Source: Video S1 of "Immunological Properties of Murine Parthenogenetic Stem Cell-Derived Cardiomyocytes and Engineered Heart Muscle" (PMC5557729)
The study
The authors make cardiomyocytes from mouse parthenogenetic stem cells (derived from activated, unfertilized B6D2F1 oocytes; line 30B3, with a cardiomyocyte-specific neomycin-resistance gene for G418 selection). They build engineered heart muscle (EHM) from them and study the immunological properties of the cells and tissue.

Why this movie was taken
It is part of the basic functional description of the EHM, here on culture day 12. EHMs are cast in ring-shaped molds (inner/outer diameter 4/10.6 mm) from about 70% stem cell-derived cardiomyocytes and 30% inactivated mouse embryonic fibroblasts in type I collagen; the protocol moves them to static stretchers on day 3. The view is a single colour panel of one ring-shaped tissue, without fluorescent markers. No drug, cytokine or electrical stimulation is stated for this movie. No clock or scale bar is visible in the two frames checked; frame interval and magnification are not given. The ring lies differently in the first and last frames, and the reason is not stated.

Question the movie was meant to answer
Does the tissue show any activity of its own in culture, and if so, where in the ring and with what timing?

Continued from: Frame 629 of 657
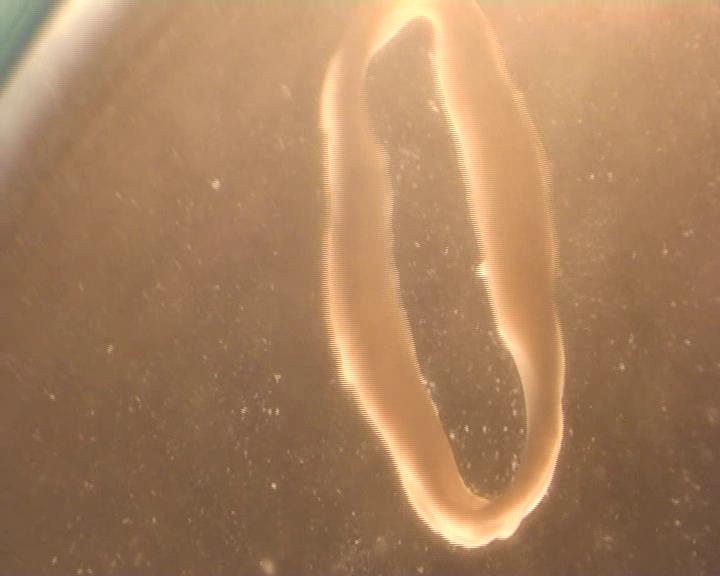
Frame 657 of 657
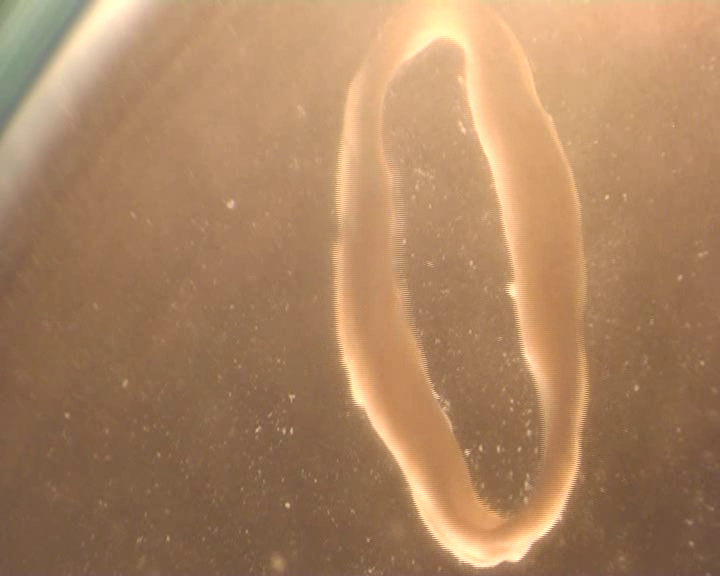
The ring is still contracting and relaxing spontaneously when the record ends. After the contraction at 629 it is open by 633-634, peaks again near 637, reopens by 639-641, contracts at 643, is open by 648, peaks near 651 and reopens; now both arms have begun another inward stroke. The peaks are about seven and a quarter frames apart, so the rhythm is even and roughly a tenth faster than at the start. The slight quickening could come from steeper diastolic depolarisation, but its cause is not visible.

Specks and ring shift by nearly the same amount, so this displacement belongs to the dish or camera and the tissue itself hardly creeps here.

Overall, the movie shows self-sustained, regular beating with repeated recovery, so excitation-contraction coupling evidently works. Movement starts repeatedly in the lower arm beside the slim bend, rounds the bend and then engages both arms. Early in the movie the lower arm followed only some beats, and later it followed all of them. A pacemaker-like focus near the bend with patchy conduction into the lower arm explains this best. Mechanical pulling complicates the reading, and without voltage, calcium or a frame interval neither the site nor the rate in time is proven.

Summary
This ring of cardiomyocytes, inactivated fibroblasts and collagen beats without any stated stimulation, from the first frames to the last. Pacemaker-like cells probably depolarise on their own. Gap junctions would spread the excitation, a calcium rise would shorten the sarcomeres, and calcium clearance with matrix recoil would reopen the ring.

Beats come about every eight frames at first and every seven and a quarter at the end, a rate rise of about a tenth. Up to about frame 59 strong and weak beats mostly alternate: the lower arm follows fully on some beats and barely on others, while the tissue beside the slim bend moves in all of them. From about 68 to 109 the lower arm follows every beat but progressively later, then drops out once near 115. From about 123 onward every beat is a full one. Most shortening takes about one frame and release two to three, and there is no sustained contracture.

The relaxed ring also creeps and turns relative to the specks over much of the movie. Shifts of the whole field near 225–239 and 604–657 belong to the dish or camera.

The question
The movie largely answers this. The tissue has activity of its own: shape changes recur and reverse throughout, and they persist when judged against the specks or the outside clump.

Where: both arms make the main stroke, converging across the ring's short axis. Before it, the lower arm beside the slim bend moves first, and the opposite arm beside the bend follows about a frame later. This order repeats over many beats (for example 123–222 and 317–395), so the source probably lies near the lower side of the bend. First movement locates electrical origin only indirectly, and pulling between segments could blur it.

When: the source is regular, and after about 123 the whole ring beats evenly. The frame interval is not given; if the interlaced picture format means ordinary 25-frame video played at its true speed, the rate would be roughly 190 rising to 205 beats per minute.

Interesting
1. The lower arm responds to every second beat at first, then with growing delay, a dropped response (near 115) and recovery. This resembles 2:1 and Wenckebach-type conduction block at tissue that recovers slowly; simulations show every second wave blocked at such a patch (PMC4935945). I am confident of the pattern, moderately of conduction block rather than alternating calcium release. Voltage and calcium mapping would separate them.

2. The source keeps its rhythm when the lower arm drops out, which favours a local focus over excitation circling the ring. Circling waves do occur in ring-shaped human atrial tissues (PMC6946709), so this matters. Mapping, or cutting the ring at the lower arm, would test it.

3. The ring turns and creeps while the specks hold still (for example 313–475). Uneven contraction may propel this seemingly unanchored tissue. I am confident of the movement, not of its cause. Blocking myosin with blebbistatin and tracking the ring would separate self-propulsion from fluid drift.

4. The lower arm seems to roll and lose its folds as it contracts, while the broad end sharpens like a hinge. Muscle may be unevenly distributed or aligned. Strain maps matched to alpha-actinin and collagen staining would test it.

